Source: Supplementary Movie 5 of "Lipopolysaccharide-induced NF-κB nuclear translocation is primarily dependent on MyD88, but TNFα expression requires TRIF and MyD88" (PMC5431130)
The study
The authors stimulate immortalised mouse bone-marrow-derived macrophages with lipopolysaccharide (LPS), which activates the receptor TLR4, and film single cells live. They compare wild-type cells with cells lacking the signalling adaptors TRIF, MyD88 or both, to test what each adaptor contributes to NF-κB movement and to TNFα promoter activity.

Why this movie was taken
It shows the TRIF-deficient line (label "mCherry in TKO"; TKO = TRIF knockout). The cells stably carry EGFP-tagged p65 (NF-κB) and mCherry driven by a TNFα promoter; only the mCherry channel (red) is shown here, a readout of promoter activity. Single panel, one confocal plane (0.96 µm thick), 40× objective with 2× zoom. LPS (500 ng/mL according to the matching figure) was added immediately before imaging. One image every 3 min; the printed clock runs from 0 to 891 min. No scale bar is visible in the frames supplied.

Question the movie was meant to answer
Does red fluorescence from the TNFα promoter reporter change over time after LPS in macrophages lacking TRIF, and if so when and in which cells?

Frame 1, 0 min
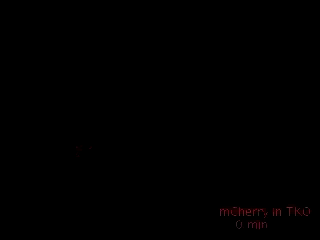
These macrophages detect LPS through TLR4, which normally signals through two adaptors. MyD88, recruited at the plasma membrane, drives rapid IKK activation, IκBα degradation and entry of p65 into the nucleus. TRIF, engaged largely after TLR4 is internalised into endosomes, adds a later input to NF-κB and activates IRF3. The cells here lack TRIF, so the experiment asks how far the remaining MyD88 arm can drive the TNFα promoter. mCherry reports that promoter's output only after transcription, translation and chromophore maturation, so it should lag behind promoter firing. Because the protein is usually long-lived, its level reflects accumulated synthesis minus loss, rather than moment-to-moment transcription.

LPS has only just been added, and the population has almost no detectable reporter, as expected before any new mCherry could be made. The exception is a small group of very faint specks, probably in one cell or a few adjacent ones. This signal must predate the LPS response: it could be basal promoter leakage, or autofluorescence from lysosomal material, and the frame cannot separate these. The p65 channel is not shown, so reporter-negative cells are invisible; darkness elsewhere means no detectable mCherry in this thin plane, not an absence of macrophages.

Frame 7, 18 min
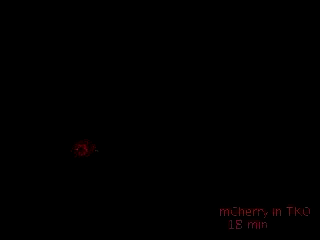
One macrophage now shows reporter signal across its body, but much of this is probably mCherry it already held rather than the TNFα promoter's answer to LPS. Its signal is already clear by 6 min. In the matching p65 recording of this field, p65 is still excluded from this cell's nucleus at 6 min and concentrates there only by about 18 min, so transcription, translation and chromophore maturation cannot yet have yielded it. Despite frame-to-frame wavering the reporter climbs, roughly doubling between 6 and 18 min, while the cell's p65 signal rises by about a third. Settling into the thin plane therefore explains part of the climb; basal promoter activity could have loaded the cell beforehand.

The earlier specks now look like parts of this single cell, and the broader signal makes purely lysosomal autofluorescence less likely. By 18 min the reporter surrounds a small dark spot that matches a p65-poor spot inside the p65-filled nucleus, so it is probably a nucleolus. No other cell has become detectable. MyD88 alone has nonetheless carried p65 into the nucleus, so the lag lies downstream of translocation.

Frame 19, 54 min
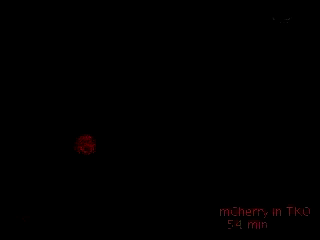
The same macrophage remains the only cell with clear reporter signal, and it keeps gaining: its total rises by about 70% between 18 and 54 min. Over the same interval its p65 signal in the matching recording rises by only about a fifth, so thickness or focus cannot account for all of the gain. Some of it is probably mCherry still maturing from before LPS. By 54 min the first product of MyD88-driven transcription could be joining it, because p65 has been nuclear in this cell since about 18 min.

The reporter fills both nucleus and cytoplasm, as expected of a small free protein. The dark spot that shifts inside the cell fits a nucleolus better than a vacuole.

Far from this cell, barely detectable specks come and go from about 27-30 min over a macrophage that is strongly p65-positive. A fainter trace appears at the opposite edge from 48 min, again where a p65-positive macrophage sits. These are real cells, but their reporter is too weak and intermittent to count as promoter activation.

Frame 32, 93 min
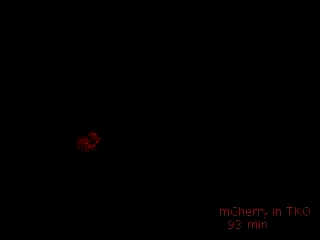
The positive macrophage reaches its reporter maximum and begins to pass it. Its signal climbs to a peak at about 72-78 min, roughly a fifth above 54 min, then drops within one frame at 81 min and settles 15-20% below the peak by 93 min. Its p65 signal in the matching recording is flat or slightly falling meanwhile, so the rise to the peak is probably real accumulation, a mix of pre-existing mCherry and perhaps the first LPS-induced product. The single-frame drop is too fast for protein turnover and is better read as noise in a weak signal.

The MyD88-driven p65 wave has already ended: p65 has left the nucleus by about 63-75 min. In bone-marrow-derived macrophages given the same LPS dose, nuclear NF-κB peaks within minutes and declines over the next two hours [PMC6418260]. The other macrophages went through the same wave without detectable reporter, so p65 entry alone does not guarantee promoter output.

The reporter-free spot, clearer from 81 min, lies over the p65-free nucleus, which is otherwise filled with mCherry. This favours a nucleolus or another mCherry-poor part of the nucleus over a macropinosome.

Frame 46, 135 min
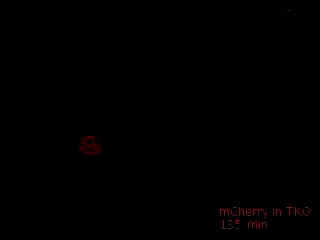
The positive macrophage is now slowly losing TNFα-promoter reporter. Its signal falls by about a fifth between 93 and 135 min while its p65 signal in the matching recording stays level, so the cell has not left the plane: loss or bleaching of mCherry is outpacing synthesis. No other macrophage in the field has accumulated reporter, although enough time has passed since the early p65 wave for mature mCherry to appear. Any MyD88-driven output in those cells remains below detection.

The cell's p65 outline stays compact, with a central nucleus. The gap in the reporter lies over that nucleus through 126 min, and one of the two gaps at 135 min does too. The second gap crosses cytoplasm that is continuous in the p65 recording, so it is probably an image effect in weak signal rather than a vacuole.

The trace at the far edge returns from 99 min and flickers at threshold without brightening. It sits over a resident, strongly p65-positive macrophage, so a weakly reporting cell there is plausible.

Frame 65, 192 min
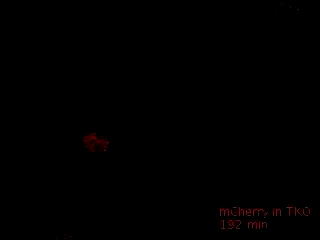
More than three hours after LPS, the positive macrophage still holds its reporter, and a second cell is just coming into reach. The first cell's signal wavers from frame to frame but averages about the same from 120 to 192 min, so its slow loss has paused: synthesis and loss are roughly balanced, or the pool is stable.

From about 180-183 min a faint cluster appears at the field edge nearest that cell. In the matching p65 recording a macrophage crosses that edge at the same moment, so its arrival explains why reporter appears there now; whether it is also inducing mCherry cannot yet be told. Specks at the far edge recur over a macrophage that has been in place throughout.

The first cell's reporter-free gap is single at 144 min, nearly gone at 174 min and back by 183 min. It keeps lying over the nucleus, so a nucleolus or similar region passing through the thin plane is likelier than a vacuole. At 192 min the reporter is unevenly spread, although the p65 outline is still compact, so the notch in the signal is not a notch in the cell.

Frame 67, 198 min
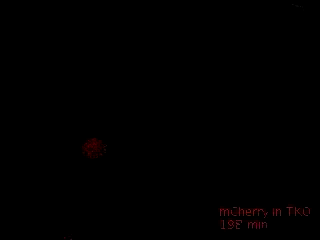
The positive macrophage dims slightly without changing shape. Its reporter falls by about a fifth at 195-198 min and becomes more evenly granular, while its p65 signal is unchanged and its p65 outline is compact at 192, 195 and 198 min. The indentation seen in the reporter at 192 min was therefore patchy mCherry within an intact cell, not a retracting protrusion, and there is no rounding to explain by actomyosin or mitosis. The body shifts by about a quarter of its diameter.

Six minutes is short for turnover, so noise in a weak signal probably accounts for much of the drop. A real decline would have to show as a trend.

The faint traces at both edges persist only at threshold, and the far one almost vanishes at 195 min. The nearer cell is still mostly outside the field, so its weakness says little about its promoter.

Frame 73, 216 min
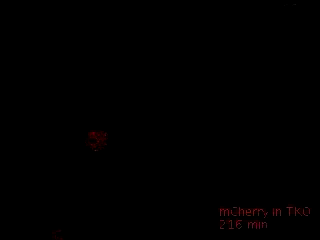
The positive macrophage is beginning a real decline in reporter. Its signal wavers, a little stronger at 201-204 min, weaker at 207 and 213 min and partly recovered at 216 min, but each swing ends lower: the 207-216 min average is about 30% below that of 195-204 min. Its p65 signal falls by only about a tenth, so the cell has not left the plane. The 3-min swings are too fast for synthesis and loss and are better treated as noise; the downward drift fits mCherry loss or bleaching with little replacement.

The cell does not divide or change outline appreciably. A reporter-free gap reopens from 213 min over the nucleus, again consistent with a nucleolus or another mCherry-poor part of it.

At the nearer edge the trace almost disappears at 207-213 min, then returns broader at 216 min, as the p65 recording shows that macrophage moving further into the field. Its abrupt return is therefore arrival, not induction. The far trace only flickers.

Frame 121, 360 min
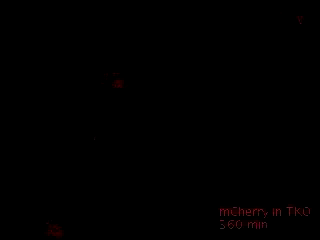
Between four and six hours after LPS, one TRIF-deficient macrophage empties of TNFα-promoter reporter while two others begin to fill. The originally positive cell loses half its signal roughly every 30 min, breaks into specks by 312 min and is nearly undetectable by 336 min. In the matching p65 recording it stays in place, in plane and about as bright in p65, so this is loss or bleaching of mCherry with little replacement, not departure or lysis.

The nearer-edge macrophage more than doubles its reporter between about 240 and 345 min. Part of this is the cell moving fully into view, but reporter per cell area rises roughly fourfold while its p65 does not, so mCherry is accumulating. A second macrophage, a few cell widths from the fading one, flickers at threshold from about 300 min and is clear by 360 min, with its reporter concentrated over the nucleus. That cell was already there and p65-positive for hours, so it switched on rather than crawled in. Opposite trends in the same plane argue against focus or uniform bleaching. MyD88-driven output is therefore possible but late, weak and asynchronous. The far-edge cell shows only a brief trace at 360 min.

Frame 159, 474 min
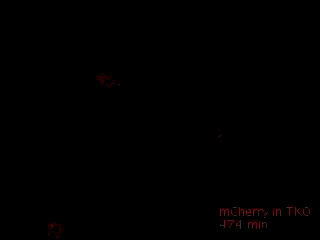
Between six and eight hours after LPS, one TRIF-deficient macrophage slowly builds TNFα-promoter reporter while another holds a plateau. The cell that emerged near the faded one gains by about half over the interval, averaged over half-hours, with its p65 signal level in the matching recording. Its reporter is densest over the nucleus; the gap at 474 min lies inside that nucleus. The nearer-edge macrophage fluctuates around a plateau, and its dark centre at 474 min also coincides with the nucleus.

Persistence for over 100 min in cells that stay in place and in plane fits weak MyD88-driven synthesis balancing or slightly exceeding loss, and a pool carried in by movement is no longer a good explanation for the first of them.

The originally positive macrophage does not recover. In the p65 recording it rounds up after about 375 min and divides by about 420 min, and neither daughter shows reporter.

The far-edge trace breaks up by 378 min and is gone by 435 min. From 435 min a new faint trace recurs mid-field, over one of two small round macrophages, still too weak to call activation.

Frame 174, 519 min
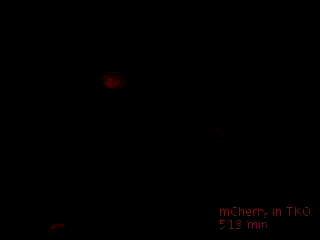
Between eight and nine hours after LPS, one TRIF-deficient macrophage clearly raises its TNFα-promoter reporter. The cell that emerged near the faded one more than triples its signal between 480 and 519 min, in steps at 489 and 516 min. In the matching p65 recording its size and brightness hardly change, so thicker cytoplasm entering the plane does not explain the rise. The steps themselves are too quick for synthesis and probably reflect noise and display of a weak signal; the trend beneath them fits accumulation. By 519 min the reporter fills the nucleus most densely.

mCherry from the early MyD88-driven wave should have matured hours ago, so this points to late transcription. Autocrine TNF re-engaging NF-κB is one speculative source.

The nearer-edge macrophage does not follow: its signal drops by about a third by 519 min, when only an arc beside the nucleus remains. The mid-field trace now outlines one of two small round macrophages and has risen slightly since 450 min, so a third late, weak responder is becoming plausible.

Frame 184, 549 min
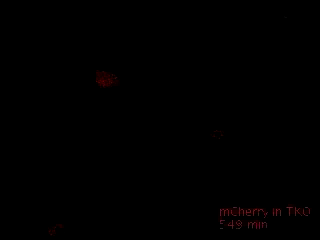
Half an hour on, the best candidate macrophage keeps the TNFα-promoter reporter it gained, so the brightening at 519 min was a lasting rise and not a passing thickening. Its total stays within about 15% of that level for most frames, with synthesis and loss now roughly balanced. Reporter is concentrated over the nucleus at 519-534 min, then looks more even and granular by 549 min. The cell shifts by about a third of its width and tapers at one end, which suggests crawling or stretching.

Bright specks near its margin around 540-543 min do not persist in place. Similar specks around this cell appear in the p65 recording, so they are more likely debris or reflective material than mCherry in lysosomes.

The nearer-edge macrophage keeps losing reporter, down by about 40% since 519 min as its ring fragments. The mid-field macrophage drifts upward, from about 0.4 to 0.6 of a unit on the same scale where the candidate reads 9, so it remains close to detection. Opposite trends again show that the cells are responding on separate schedules.

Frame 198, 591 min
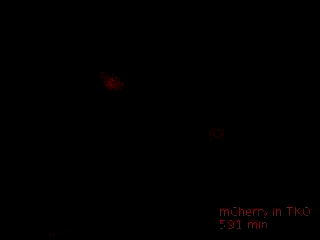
Nearly ten hours after LPS, the best candidate macrophage sits on a reporter plateau while the mid-field cell rises toward detection. The candidate swings between frames, highest near 573 min, but its half-hour average is unchanged, so MyD88-driven synthesis and loss are roughly balanced. In the matching p65 recording it remains a spindle-shaped cell that sways back and forth by about a third of its width, so its rounder reporter patch at 585 min and its projection at 591 min reflect a small contraction and stretch. Bright specks at its margin at 564-576 min resemble material seen beside it in the p65 recording, which makes lysosomal mCherry less likely.

The mid-field macrophage roughly triples its reporter between 549 and 591 min, passing from a sparse ring to a filled patch at about 582-585 min and a broader body after it. It stays in place and its p65 does not rise in step, so slow MyD88-driven accumulation is the best explanation. The nearer-edge macrophage fades to specks. The cells do respond, but one at a time.

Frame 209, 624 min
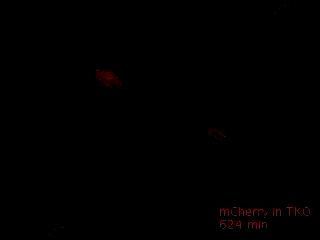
More than ten hours after LPS, two TRIF-deficient macrophages hold their TNFα-promoter reporter on a plateau. The best candidate averages the same as before, with 3-min swings around it. It is stretched into a spindle, and the projection at 591-606 min is one of its tapered ends. The cell body stays in place to within a few percent of its length in the matching p65 recording, so this is stretching and reshaping rather than crawling.

The mid-field macrophage keeps the reporter it gained by 591 min, close to level through 624 min although its outline looks ring-like at 603 min and gapped at 624 min. Its gain was therefore accumulation that has lasted at least half an hour, not just reshaping. Both cells sit steadily in the plane, so each probably makes mCherry about as fast as it loses it, at very different levels: the mid-field cell carries about a quarter of the candidate's signal.

The nearer-edge cell dwindles to a few specks. A far-edge trace flickers from 606 min, too weak to count as a newly responding cell.

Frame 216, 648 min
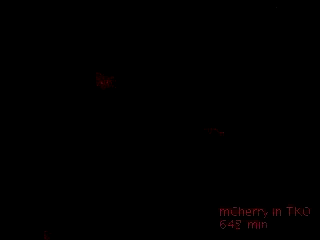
Nearly eleven hours after LPS, the best candidate macrophage slips a little from its reporter plateau and then dims abruptly in the last frame. Its signal is about a fifth lower at 627-642 min than at the brightest point at 624 min, then falls by nearly half in one frame. The mid-field macrophage drops to about a third in that same frame. In the matching p65 recording both cells keep their outline and brightness, so neither has left the plane; a shared single-frame step in two cells is more likely an imaging fluctuation in a weak signal than biology.

The candidate reshapes in place, shortening and lengthening with no net travel. Its p65, clearly excluded from the nucleus at 549 min, now looks nearly even across the cell. That could be renewed p65 entry sustaining late promoter activity, or a nucleus that has moved partly out of the plane.

The mid-field cell fades from its plateau from 633 min before the step, so its pulse may be ending. The near-edge trace stays at threshold.

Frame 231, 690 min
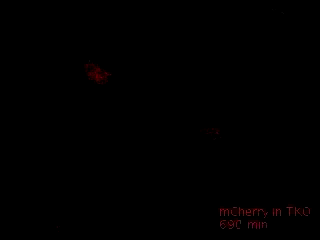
The best candidate macrophage returns to its earlier reporter level while it shifts position. Its signal stays low to 660 min, partly recovers from 666 min and is strongest at 690 min, reaching the level it held at 550-625 min but no higher. Its p65 signal is steady throughout the matching recording, so neither the dip nor the recovery is the cell crossing the plane. Late MyD88-driven synthesis renewing the pool is possible; noise in a weak signal contributes, since the top value is one frame.

A tapered extension appears by 675 min with denser reporter behind it over the nucleus, and the body advances about two-fifths of a cell width by 690 min, consistent with protrusion followed by translocation. A bright speck at the cell's margin at 654-660 min, gone by 666 min, cannot be identified.

The mid-field macrophage also dips, to about 0.6 on the scale where the candidate reads 5, and brightens at 675 min to about 2 before settling near 1. It shares the dip and recovery in part but does not regain its earlier plateau, so its pulse is waning. The near-edge trace drops to isolated specks.

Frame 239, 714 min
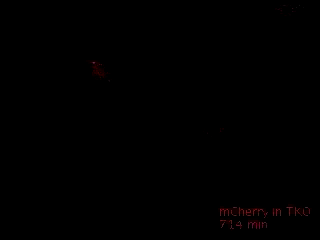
The best candidate macrophage fluctuates around a slightly falling reporter level. Its signal eases from 693 to 702 min, jumps at 705 min, slips at 708-711 min and halves within 3 min at 714 min. In the matching p65 recording the cell keeps the same area and brightness at 714 min, so it has not lifted, rounded or left the plane, and so rapid a loss cannot be turnover. The swings are better read as noise in a dim reporter; a real decline would have to persist. The gain at 690 min was brief, so it does not show a fresh burst of synthesis.

A bright speck stands out at its margin at 714 min, which one frame cannot identify.

The mid-field macrophage loses most of its remaining reporter, although its p65 stays bright and the cell stays in place. Its pulse of promoter output is ending. A cell-sized scatter of specks appears at the far edge at 714 min, over a macrophage that has been in view since the start. It therefore did not enter the plane; whether it is starting a weak response needs later frames.

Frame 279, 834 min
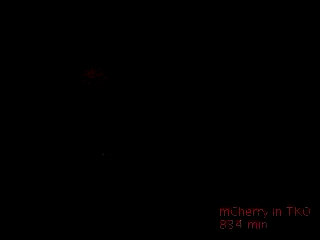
Twelve to fourteen hours after LPS, the responding TRIF-deficient macrophages lose their TNFα-promoter reporter one after another. The best candidate cell recovers from its dip at 714 min, then declines with a half-time of roughly 80 min, to about a third of its earlier plateau by 834 min. In the matching p65 recording it remains in plane with p65 little changed, so this is genuine loss or bleaching of mCherry that synthesis no longer replaces. The temporary brightenings at 774-795 min are noise or brief output on that slope. The reporter-free gap at 813 min lies over the nucleus, and the cell shows little net travel.

The far-edge macrophage, resident throughout, holds a weak, cell-sized reporter signal from about 717 to 750 min and then loses it. It may be a fourth late responder, close to the detection limit. The mid-field macrophage is undetectable, apart from isolated specks, after about 750 min.

Bright specks recur at changing positions on the candidate's margin; their identity is uncertain. New specks near the first positive cell's former position at 834 min are too weak to count.

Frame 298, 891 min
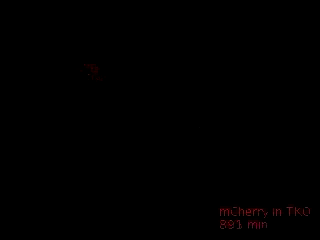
By almost fifteen hours after LPS, the TRIF-deficient macrophages have each finished or nearly finished a weak pulse of TNFα-promoter reporter, and no lasting rise is shared across the field. The best candidate cell shrinks to a thin streak at 843 min, brightens on one side at 852 min, then stays weak and patchy to 891 min. Its p65 signal and outline remain full in the matching recording, so the streak is dim reporter in an intact, in-plane cell, not a cell leaving the plane. Its mCherry pool is running down.

MyD88 alone can therefore drive some output, but it is low, late and confined to a minority of cells, even though it carries p65 into their nuclei within 20 min of LPS. Cells of the wild-type recording become about ten times brighter, so losing TRIF probably weakens the step between p65 entry and promoter output.

A bright speck recurs along one margin of this cell from 852 to 882 min. It lacks the reporter's hue, so refractile or autofluorescent material is likelier than lysosomal mCherry. The similar specks away from the cell fade by 864 min and were not a responding macrophage.

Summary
LPS activates TLR4, which normally signals through MyD88 and TRIF. These macrophages lack TRIF, so MyD88 must drive p65 to the TNFα promoter. The matching p65 recording of the same field shows that it does: p65 enters nuclei by about 18 min and has left them by about 75 min. Reporter output is nevertheless weak and staggered. One macrophage was already clear by 6 min, before p65 entry, so it held basal mCherry; it rose to a peak at 72-78 min, stayed near a plateau to about 190 min and was nearly empty by 336 min. A macrophage that crawled in at the near edge at 180 min filled to a plateau at about 300-510 min. A resident cell switched on from about 300 min, more than tripled between 480 and 519 min, held to about 705 min and then declined. A mid-field cell rose from 435 min, peaked at about 580-625 min and was gone by about 750 min. The p65 signal of these cells changed little during these slow trends, so they are changes in reporter, not cells drifting through the plane. Swings over 3 min are mostly noise.

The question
Yes, reporter fluorescence changes after LPS, in individual cells and at different times. The first cell's signal is probably largely pre-existing, with possible early induction up to 78 min. The resident cell (from about 300 min) and the mid-field cell (from 435 min) are the best evidence for MyD88-driven output, because both sat in place, p65-positive and reporter-negative, for hours before. The near-edge cell's rise (about 240-345 min) is partly entry into view. Output is low and each pulse ends within hours. In the paper's wild-type recording, cells start at about 93-315 min and reach sums of about 40,000-97,000 against 2,000-16,000 here, some of them saturated, and in the recording of cells lacking both adaptors almost no reporter appears. TRIF therefore probably amplifies output rather than being strictly required for it. Only one field of each line is seen, and display settings may differ between movies.

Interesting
First, every macrophage that could be followed took p65 into its nucleus early, yet only a few made visible reporter, hours apart. This could mean rare late transcription, for instance through autocrine TNF or renewed p65 entry, or a threshold that most cells never cross. I am confident in the staggered timing, not in the cause. Following single cells with TNF blockade and RNA FISH for the reporter would help.

Second, the first cell lost half its reporter about every 30 min, the resident cell only about every 80 min, while p65 stayed bright. This could be fast mCherry turnover, bleaching, or residual synthesis in the slower cell. Bleaching is unlikely to be the whole story, because some wild-type cells stay bright for hours. I am confident the loss is real, but unsure of the mechanism. A cycloheximide chase with reduced imaging would separate these.

Third, mCherry was denser over the nucleus than in the cytoplasm, about 1.4-fold in the first cell and 2-3-fold in the dimmer ones, and the reporter-free gap often lay inside the nucleus. Nuclear enrichment could reflect a property of the reporter or simply the greater cell depth there, and the gap is probably a nucleolus. I am fairly confident in the position, less in the identity. A nuclear dye and a nucleolar marker would settle it.

